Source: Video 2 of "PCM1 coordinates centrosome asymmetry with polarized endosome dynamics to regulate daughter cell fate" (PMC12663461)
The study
The authors image radial glia progenitors (RGPs), the neural stem cells of the embryonic zebrafish forebrain, as they divide, and ask what the centrosome-associated protein Pcm1 does in division and daughter cell fate.

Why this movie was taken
It is one of three example recordings of Pcm1 in living RGPs, in embryos of about 24 hpf without pcm1 knockdown or knockout. Pcm1-GFP (green) comes from mRNA injected into one blastomere at the 16-cell stage, so labelling is sparse and its level varies. Magenta is endogenous Notch ligand Delta D (Dld) that cells have internalised, labelled by antibody injected into the brain ventricle. Myr-TdTomato marks membranes; the caption calls it red, but it appears blue in the frames. Single merged panel; basal is up and posterior is right. Each frame is a projection of 8 planes 1 µm apart, taken every 30 s; a clock is printed in minutes. Scale bar 5 µm. A text card comes first.

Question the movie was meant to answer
Where are Pcm1-GFP and internalised Dld in an RGP over time, and how is each distributed along the anterior-posterior axis?

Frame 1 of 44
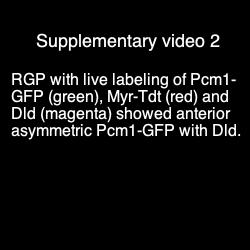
Radial glia progenitors are the neural stem cells of the zebrafish forebrain: elongated epithelial cells whose apical ends line the ventricle and whose basal processes reach toward the outer brain surface. In other work, their nuclei travel along this axis and they divide at the ventricle, often producing one daughter that stays a progenitor and one that differentiates. Notch signalling helps separate these fates, and earlier zebrafish studies found that endosomes carrying internalised Delta D move along microtubules by dynein and are inherited unequally, with the daughter receiving more tending to self-renew. Pcm1 is the scaffold of centriolar satellites, granules that gather around the centrosome and deliver proteins to it by microtubule transport, so it could plausibly link the centrosome to this endosome traffic.

The recording asks whether Pcm1-GFP and antibody-labelled Dld endosomes share one side of the cell, with Myr-TdTomato giving its outline. Since the GFP protein is made from injected mRNA, its amount may not match the native level.

No cell is visible yet, so its cell-cycle stage is unknown. The opening card states the authors' conclusion, anterior Pcm1-GFP enrichment with Dld, which the coming frames must support.

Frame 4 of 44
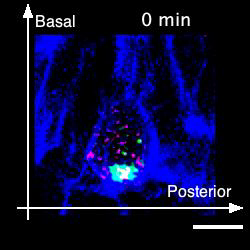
The progenitor has gathered most of its Pcm1-GFP into one compact mass about 3 µm across, just inside its apical end near the ventricle. This is probably a cloud of centriolar satellites around the centrosome, which sits apically in interphase radial glia, though no centriole marker confirms it. Myr-TdTomato outlines a cell body that narrows basally, without the rounding of mitosis or two separated Pcm1 foci, so the cell has probably not yet entered division.

Internalised Dld overlaps the core of the Pcm1 mass, but many Dld puncta remain scattered through the cell body, along with a few small Pcm1-GFP spots. Dynein may be drawing endosomes toward the centrosome, but a single time point cannot show transport. Projection or bleed-through from the bright GFP could exaggerate the overlap.

At 0 min the Pcm1 mass lies near the middle of the anterior-posterior axis, with Dld on both sides, so the anterior bias claimed on the card is not yet evident.

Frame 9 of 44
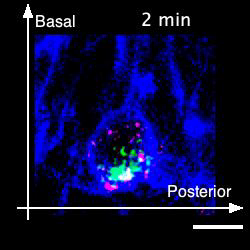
The progenitor is rounding up and its Pcm1 cloud is loosening, which together suggest that it is approaching or entering mitosis. Myr-TdTomato, which outlined a tapering cell body at 0 min, now closes over it as a dome, probably because the actomyosin cortex is stiffening. With no chromatin marker, the stage remains a guess.

Most Pcm1-GFP stays apical, but over the last minute larger Pcm1 clumps have appeared just basal to the main mass, and an irregular arm extends toward the posterior side. In other cells, satellites disperse as mitosis begins, which would fit; early centrosome separation is another possibility, but two clear poles are not visible.

Dld still overlaps the Pcm1 core, while fewer puncta occupy the middle of the cell and more lie near its edges and around the mass. Puncta change too much between 30 s frames to show directed transport. The Pcm1 outside the main mass leans posterior, so anterior enrichment is still not apparent.

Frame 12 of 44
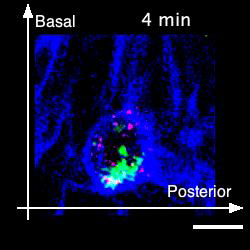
The progenitor's Pcm1 cloud keeps loosening while the cell stays rounded and undivided. The compact apical mass has become a ragged band about 5 µm long, running from the anterior apical side up the posterior side. The posterior arm briefly formed a distinct lobe with its own Dld overlap, then rejoined the mass, so separating spindle poles cannot be claimed. Satellite dispersal on entering mitosis, or remodelling of microtubules around separating centrosomes, would both fit. Dld is sparse in the middle of the cell, probably because the nucleus or condensed chromosomes occupy it, yet a Pcm1 clump basal to the band reaches this region, perhaps lying above or below the nucleus in the projection.

The strongest Dld overlap, central at 2 min, is weaker by 4 min and lies at the anterior apical end of the band. Other Dld puncta cluster along the anterior and basal edges, and a small Pcm1 spot accompanies the anterior ones in the last two time points. This hints at anterior Dld, but most Pcm1 still spans the apical side and reaches posteriorly.

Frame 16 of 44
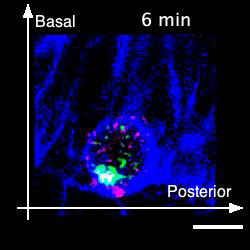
The progenitor is now concentrating its main Pcm1 pool at its anterior apical corner, the first clear support for the anterior bias on the card. The band shortens from about 5 to 3 µm as its posterior arm breaks up. A separate posterior Pcm1 lobe stands out at 5 min but is reduced to specks by 6 min. That lobe could mark a second centrosome holding less Pcm1, or simply a drifting satellite cluster.

Dld overlaps the core of the anterior mass strongly again, which fits endosomes gathering with satellites at one side, probably by dynein. Other Dld puncta remain around the cell edge, and a bright patch at the apical membrane lacks Pcm1; it could be recent uptake or antibody still bound at the ventricular surface.

The hooked Pcm1 cluster in the middle of the cell shrinks by 6 min while fine Pcm1 granules appear around it. Satellites may be dispersing through the cytoplasm, as might happen if the nuclear envelope had broken down, though projected cytoplasm could look similar. The cell remains rounded, without a furrow.

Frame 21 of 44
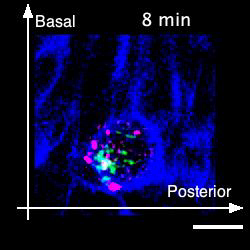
The progenitor keeps most of its Pcm1 anterior, and the pool has shifted about 1 µm basally, from the apical corner to along the anterior side. It stays compact until about 7 min, when a small Pcm1-free gap shows within it, then stretches along that side and breaks into clumps by 8 min. If the pool surrounds a centrosome, this could be a spindle pole moving toward the anterior-posterior axis while its satellites disperse, but neither spindle nor centrioles are labelled.

A smaller Pcm1 cluster persists in the middle of the cell, changing shape and ending as fragments. No matching pool forms posteriorly, so a posterior pole, if present, carries few satellites.

Dld still overlaps the anterior Pcm1 core, though over a smaller area by 8 min. Large Dld puncta also appear at the anterior edge in the last minute, outside the Pcm1. They strengthen the anterior Dld bias, perhaps as clustered endosomes, although projection could include a neighbour's. The apical Dld patch remains Pcm1-poor, and no furrow is visible.

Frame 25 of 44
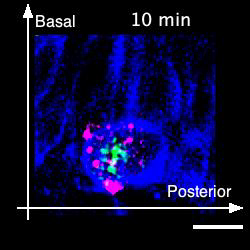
The progenitor begins to lengthen along the anterior-posterior axis, probably as it enters anaphase, while keeping its Pcm1 in the anterior half. Its Myr-TdTomato outline, about 6.5 µm long until 9 min, reaches nearly 8 µm by 10 min, and a faint membrane band starts to cross its middle. The outline is not yet indented, and neither chromosomes nor spindle are labelled.

Pcm1 covers its smallest area at 9 min, less than half of that at 3 min, which fits satellites partly dispersing in mitosis, as in other cells (PMC8650133). The mid-cell fragments give way to branches joined to the anterior pool, leaving the posterior half almost empty. Pcm1 then forms an arc along the anterior side, and in the last 30 s it breaks into clumps about 0.5 µm nearer the cell centre. A pole in anaphase should move outward, so this step weakens the spindle-pole reading; satellites drawn toward the middle of the spindle might behave this way.

Dld overlaps the arc strongly, then much less once Pcm1 shifts inward. Large Dld puncta stay along the anterior edge and only small ones lie posteriorly, so both markers are biased anteriorly without always coinciding. The Pcm1-poor apical Dld patch has enlarged, perhaps by endosome clustering or added surface antibody.

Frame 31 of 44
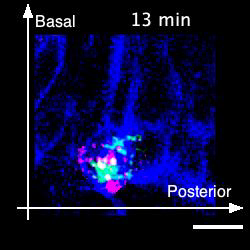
The progenitor divides into an anterior and a posterior daughter. It lengthens to about 8.5 µm by 11 min, its basal outline dips between two lobes, and the Myr-TdTomato band across its middle strengthens sharply between 11 and 12 min. This is probably cytokinesis, with the furrow and newly added membrane closing off a posterior compartment about 3 µm across inside. The band lies near the centre of the outline, so the daughters start similar in size. Chromosomes and the contractile ring are unlabelled, so the moment of separation is uncertain.

Pcm1 merges into a compact mass just anterior to this band by about 12 min, then withdraws about 1 µm anteriorly and apically. A branched arm remains along the boundary, and at 13 min about a tenth of the Pcm1 signal reaches the posterior side. In a control progenitor of the same study with labelled centrioles, both centrosomes stay near the outer ends of the dividing cell, so a mass beside the division plane is probably not a spindle pole.

Larger Dld puncta abut the Pcm1 mass, and overlap strengthens in the last minute. In other work, internalised Dld gathers mid-spindle in anaphase and is then distributed unequally with dynein's help (PMC9174586), which fits this sequence. The posterior daughter holds only small Dld specks and traces of Pcm1.

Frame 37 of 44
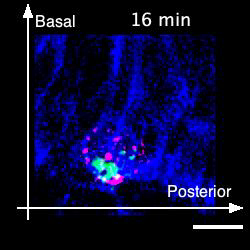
The anterior daughter takes nearly all the Pcm1 and draws it into one apical cloud, while the posterior daughter stays almost empty. The arm along the boundary breaks into curved fragments by 14 min and then dwindles to specks, and the main mass rounds up to a little under 3 µm by 16 min. By then more than 90% of the Pcm1 signal lies anterior to the division plane. Satellites probably regather as interphase-like microtubules regrow; the small gap in the mass could hold the centrosome, though it is unmarked.

Myr-TdTomato keeps the two daughters apart, but the boundary broadens and its signal becomes less even by 16 min, perhaps because the contact tilts through the projection. The posterior daughter's interior narrows from about 2.5 to 2 µm, probably an early step in regaining a columnar shape.

Dld puncta line up along the anterior side of the boundary at 15 min while others overlap the Pcm1 cloud broadly; by 16 min they mostly abut its basal and apical edges. At 16 min a strand of Dld also runs posteriorly along the apical surface, so Dld's anterior bias is real but looser than Pcm1's.

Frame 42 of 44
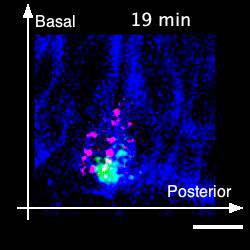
Both daughters are becoming taller and narrower, as expected when newborn cells settle back into the neuroepithelium. The anterior daughter is only about 3.5 µm wide by 18 min, and its Dld puncta reach 2 to 3 µm farther basally into a taper, like the cell body at 0 min. The posterior daughter, outlined by Myr-TdTomato beside it, narrows to a column less than 2 µm across inside.

The anterior daughter keeps Pcm1 as an apical cloud about 3 µm across, probably satellites held around a centrosome. Its small gap persists to 18 min and fills by 19 min. Short posterior arms come and go at the boundary. The posterior daughter must have inherited a centrosome to have divided normally, yet it shows almost no Pcm1-GFP, so the cloud reports unequal satellites rather than the centrosome itself.

The apical Dld patch touches the Pcm1 mass, then vanishes within 30 s at 17 min as overlap strengthens on the cloud's basal side. It may have joined the cloud, or simply left the imaged volume. By 19 min Dld overlaps only the basal part of the cloud, and larger puncta lie anterior and basal to it, so shared anterior bias does not require full colocalisation.

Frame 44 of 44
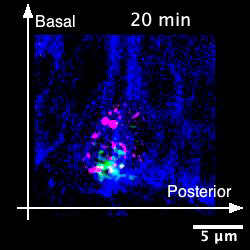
The anterior daughter loosens its apical Pcm1 cloud into an open mesh of granules over this last minute, with clumps extending about 2 µm basally. Satellites are probably rearranging on microtubules, although the total labelled area also shrinks, so loss of signal or drift out of the imaged volume could contribute. The gap reopens, so its filling at 19 min was transient.

Dld reaches the cloud's anterior edge and partly overlaps Pcm1 there in the last two time points, while smaller puncta curve around the posterior-basal clumps. The basal puncta appear as a 2 µm rod, then a doublet, which suggests endosomes clustering, though projection could align separate ones. Much Dld thus remains away from Pcm1.

The posterior daughter stays nearly empty, though its outline is now faint. Within the anterior daughter Pcm1 lies from the middle toward the boundary with its sister, so the anterior enrichment is between daughters, not within this one. The movie supports unequal inheritance of both Pcm1 and Dld by the anterior daughter, with only partial overlap between them. Neither daughter is followed long enough to show its fate.

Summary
Radial glia progenitors are neural stem cells that divide at the ventricle. In other work, their daughters can inherit unequal amounts of Dld endosomes through dynein transport, and the Notch-high daughter receives more (PMC9174586). Pcm1 scaffolds centriolar satellites, which travel on microtubules around the centrosome, so it could help organise this endosome traffic.

At 0 min the progenitor holds a compact, central apical Pcm1 cloud overlapping some Dld. The cell rounds by about 2 min, and by 4 min its Pcm1 has loosened into a ragged apical band reaching posteriorly. Pcm1 becomes mainly anterior from about 6 min and covers its smallest area near 9 min. The cell then lengthens from about 6.5 to 8.5 µm between 9 and 11 min, and a membrane band crosses its middle between 10 and 12 min, dividing it into anterior and posterior daughters. Pcm1 gathers just anterior to this plane at 12 min, then withdraws into the anterior daughter and forms one apical cloud by 16 min. Dld stays mostly in the same daughter.

By 20 min both daughters have become taller and narrower, and the anterior daughter's Pcm1 cloud opens into a mesh. Spindle and chromosomes are not labelled.

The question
For this cell the movie answers it. Pcm1 starts near the middle of the anterior-posterior axis (frame 4) and still reaches posteriorly at 4 min (frame 12). It concentrates anteriorly from about 6 min (frame 16), moves close to the division plane during cytokinesis (frame 28), and from 14 min more than 90% of its signal lies in the anterior daughter (frames 37, 44). Internalised Dld is also biased anteriorly, but more loosely: over 80% lies anterior to the division plane after 14 min, it overlaps only part of the Pcm1, and many puncta lie along the anterior edge, basally, or in small numbers posteriorly.

One cell, shown as projections, cannot establish how common the bias is, whether Pcm1 causes it, or what fate each daughter takes.

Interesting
Pcm1 does not stay with a spindle pole. It starts to shift inward as the cell lengthens, gathers beside the division plane at 12 min and then enters one daughter. In another recording of the study, a Pcm1 mass also reaches the plane but then settles in the posterior daughter, while in a progenitor with labelled centrioles both centrosomes stay near the outer ends. Satellites may therefore be gathered on central spindle microtubules and sorted late. I am confident of the movement, but not of its cause. Imaging Pcm1 with centriole, microtubule and chromatin markers, then briefly inhibiting dynein at anaphase, would test it.

Satellites disappear in mitosis in other cells (PMC8650133), but here Pcm1 shrinks to less than half of its 3 min area by 9 min without vanishing, and recovers during cytokinesis. Dispersal may be incomplete in these cells, or the injected mRNA may make more Pcm1 than can disperse. Confidence is moderate, since the area also fluctuates between frames. Tagging endogenous Pcm1 would separate these.

Dld puncta are mostly small at 4 min, but larger ones lie outside Pcm1 at 8 and 20 min, and an apical patch poor in Pcm1 persists until about 17 min. Endosomes may cluster or fuse, and some Dld may travel without Pcm1. The incomplete overlap is fairly certain; fusion is a guess, since projection can merge puncta. Faster volumetric tracking with Rab5 and Rab7 markers, plus washing out or quenching surface antibody, would separate clustering, fusion and fresh uptake.

